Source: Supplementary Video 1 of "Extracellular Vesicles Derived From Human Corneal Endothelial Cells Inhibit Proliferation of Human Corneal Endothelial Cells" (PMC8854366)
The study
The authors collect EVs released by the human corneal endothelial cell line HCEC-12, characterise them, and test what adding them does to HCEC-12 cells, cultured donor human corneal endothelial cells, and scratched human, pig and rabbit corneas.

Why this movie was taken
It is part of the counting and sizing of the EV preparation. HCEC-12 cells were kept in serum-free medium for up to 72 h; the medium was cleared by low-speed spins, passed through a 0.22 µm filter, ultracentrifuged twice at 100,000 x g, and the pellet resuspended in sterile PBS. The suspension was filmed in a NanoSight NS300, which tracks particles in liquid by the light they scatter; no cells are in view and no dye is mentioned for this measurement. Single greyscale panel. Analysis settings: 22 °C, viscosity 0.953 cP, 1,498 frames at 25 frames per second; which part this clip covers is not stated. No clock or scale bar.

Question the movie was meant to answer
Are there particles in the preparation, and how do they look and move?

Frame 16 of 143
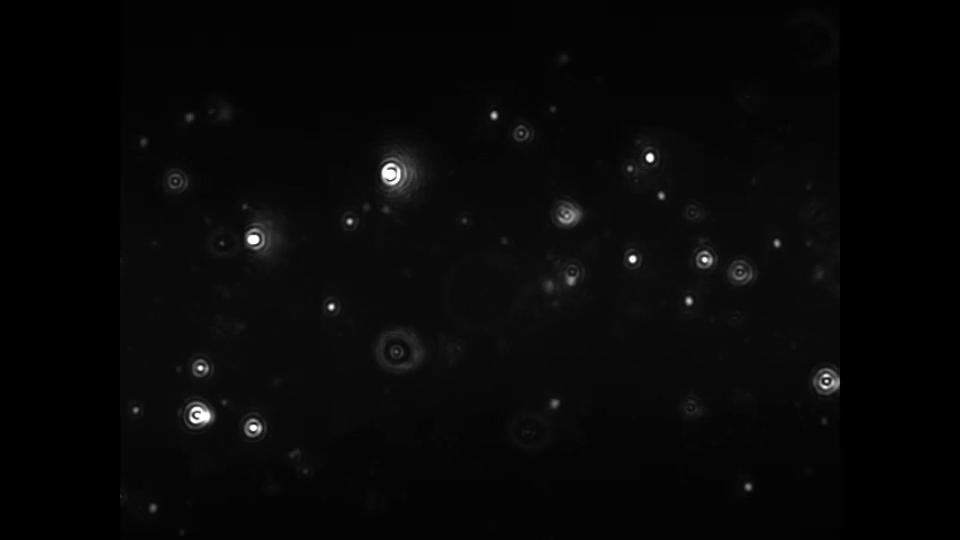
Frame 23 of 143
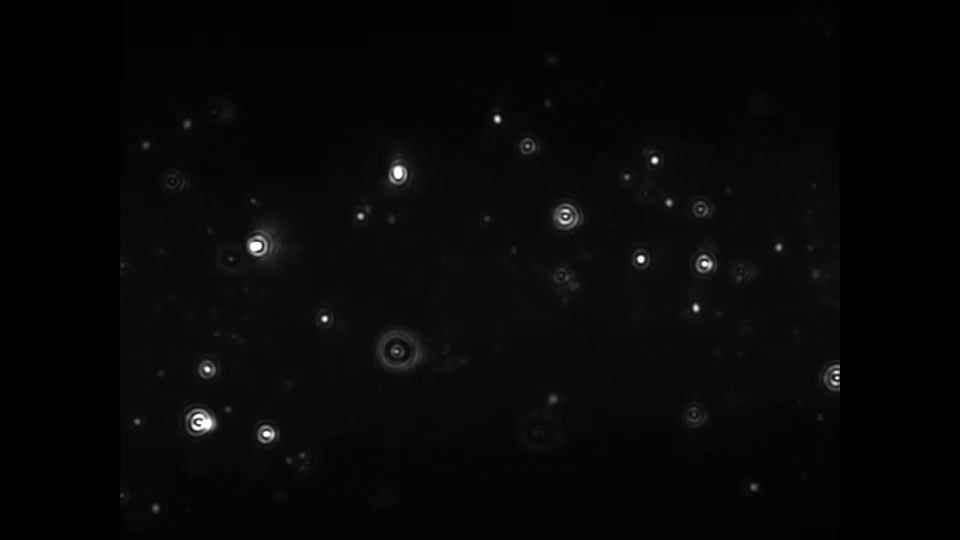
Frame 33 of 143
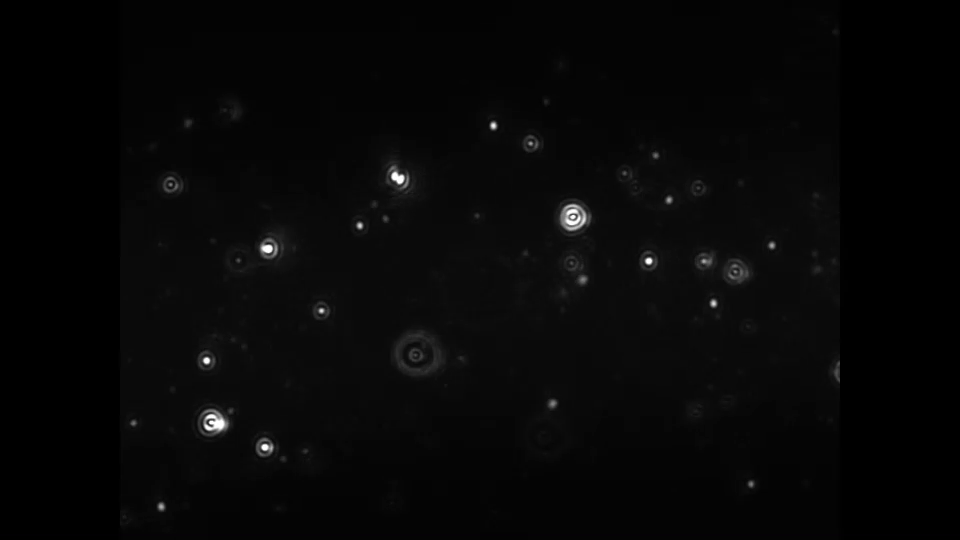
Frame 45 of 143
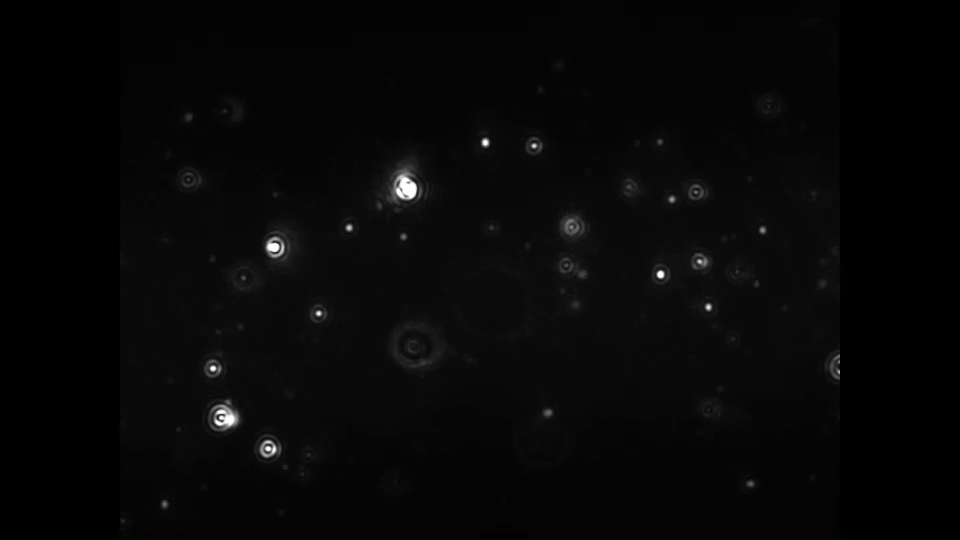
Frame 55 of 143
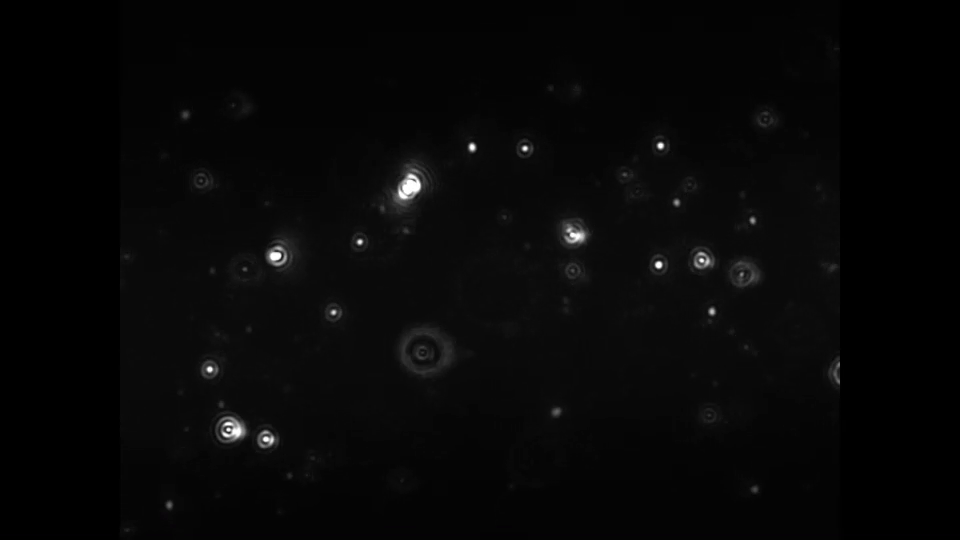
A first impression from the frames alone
A compact, ring-free particle blinks almost on and off throughout the clip. Seen: the particle is near-faint in frames 9, 33, 45, 69, 89, 94, 130 and 143 and bright in sampled frames between them (13, 37, 49, 74, 90, 98, 138). Frames 89 to 90 show recovery within one file frame. Equally compact neighbours stay steady. It has no obvious wide rings, so defocus is a poor explanation. The notes treat blinking mainly as large clumps tumbling, but this particle looks like a small point. Inference: it may be a strongly anisotropic scatterer (rod, doublet, flattened or tubular vesicle, crystal) whose scatter into the lens nearly vanishes at some orientations. Flashes from two particles overlapping in one place, or fine structure in the laser beam, could mimic this.

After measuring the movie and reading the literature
Some vesicle-preparation particles flicker as they tumble
In a film of a vesicle preparation, one bright particle (and 3 of 15 other compact tracks) changes brightness at random from frame to frame while most stay steady, probably because it is not round and scatters light differently as it tumbles.

What could not be tested comes first: there is no second movie, bead control, depolarised recording or shape image, and the shutter time is not stated. The flicker is seen; its cause is inferred.

The particle is real and was followed through all 114 distinct frames; 29 file frames are duplicates. It falls to a faint dot in 10 of 114 frames, usually recovering in the next. The camera clips it in 71 frames, so its roughly 14-fold range rests on values rebuilt from its unclipped skirt. It is not ring-free, and it is not a switch: brightness is a continuum with no memory between frames, also in the raw values.

The flicker is not shared with other particles. It is not tied to position: 186 same-place frame pairs show no common brightness (p=0.33), although three late dips lack good same-place comparisons. The particle does not jump when it dims. The ring-to-core ratio is somewhat higher in dim frames (p=0.07), which a 2-grey-level floor would explain; single-frame reversal still makes defocus unlikely.

Tumbling of a non-round scatterer fits best. With assumed pixel size and frame interval it is about 250-320 nm and should turn over in a few milliseconds, giving a fresh orientation each frame. In a size-matched model a sphere does not flicker at all. An equal doublet matches the measured log scatter of 0.53-0.57 at exposures between about 1 and 5 ms, whereas a rod matches at about 15 ms. An unequal doublet flickers too little. So the first reader's general inference, a strongly anisotropic scatterer, is supported, but rod, tube, doublet and crystal cannot be separated, nor is it shown to be a vesicle.

It is not unique: 4 of 16 compact tracks flicker and 11 of 16 are steady. Flicker is stronger in slow diffusers (rho -0.55, p=0.004, 25 tracks), but this weakens to p=0.07 in the 16 longest tracks, a few tracks may share a particle, and one slow track is steady. I treat the size link as suggestive.

The paper uses the video only to show that EVs are present; Figure 1, Supplementary Figure 1 and the table hold no brightness trace. The nearest opened paper states that orientation-driven intensity fluctuations carry shape information. EV tracking guidance already says aggregates cannot be told from large EVs, and non-spherical EVs are documented. What is left is a measured example of an ordinary optical effect, useful mainly as a caution about treating every tracked dot as a sphere.

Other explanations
Defocus (0.03 for fast flicker): reverses in one frame. Ring/core ratio is higher in dim frames (2.29 v 1.58 x10^-3, p=0.07), which is mildly against me, but equalises if 2 grey levels of floor are subtracted (1.26 v 1.32; the floor is my assumption). Depth-like slow change in other tracks has lag-1 0.91-0.96 (tracks 3, 43, 13). Depth may cause the target's slow decline.
Beam structure (0.05): same-place frames have no shared brightness (186 pairs within 2.5 px, mean correlation 0.02, p=0.33). 7 of 10 dips have clearly brighter (>2x) visits within 2.5 px; for 130 there is no nearby visit, and 134 and 143 each have only one, immediately earlier, itself about 2.4x brighter. Weak correlation with x and y (rho -0.37, 0.34), aligned with the slow decline. Structure finer than 2.5 px is not excluded.
Two independent overlapping particles (0.03): steps at dips equal other steps (2.77 v 2.81 px, p=0.99); they would diffuse apart.
Laser/camera flicker, compression, duplicates or clipping (0.03): no shared signal; dips are unclipped.
Internal change or other unnamed cause (about 0.06).
Within the favoured class, doublet/cluster v rod, tube, flattened vesicle or crystal is undecided because exposure is unknown; EV identity is also unproven.

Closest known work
Nearest, opened: PMC10912601. Same: intensity fluctuations from random orientations of a single particle carry shape information (it cites earlier work). Differs: polarised, few-particle method, not EV tracking video.
PMC3760643 (opened): EV NTA protocol; shutter 0.47-50 ms; 'NTA cannot distinguish EV aggregates from large EVs'; no flicker in passages read.
PMC13142187 (opened): tubular, oval, pleomorphic EVs by cryo-TEM; no tracking brightness.
PMC3760651 (opened) NTA plus cryo-EM, and PMC4021069 (opened) dark-field NTA: no match to flicker in EVs.
PMC5429696 and PMC13084620: abstracts only; orientation-dependent luminescence, and rotation/shape from DLS.
Left as new: only the measured example in this preparation.

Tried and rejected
Two-state blinking (not favoured); place-fixed dips; shared flicker; independent overlap; slow rotation visible over several frames; resolving shape in the image (elongation 1.0-1.2; below the optical limit). CV as ranking rejected, since depth drift and clipping distort it. My first preference for a doublet over a rod was weakened by the size-matched model. An earlier model used larger or smaller doublets and is superseded. Nine literature searches found no EV-flicker study; these match titles and abstracts only.

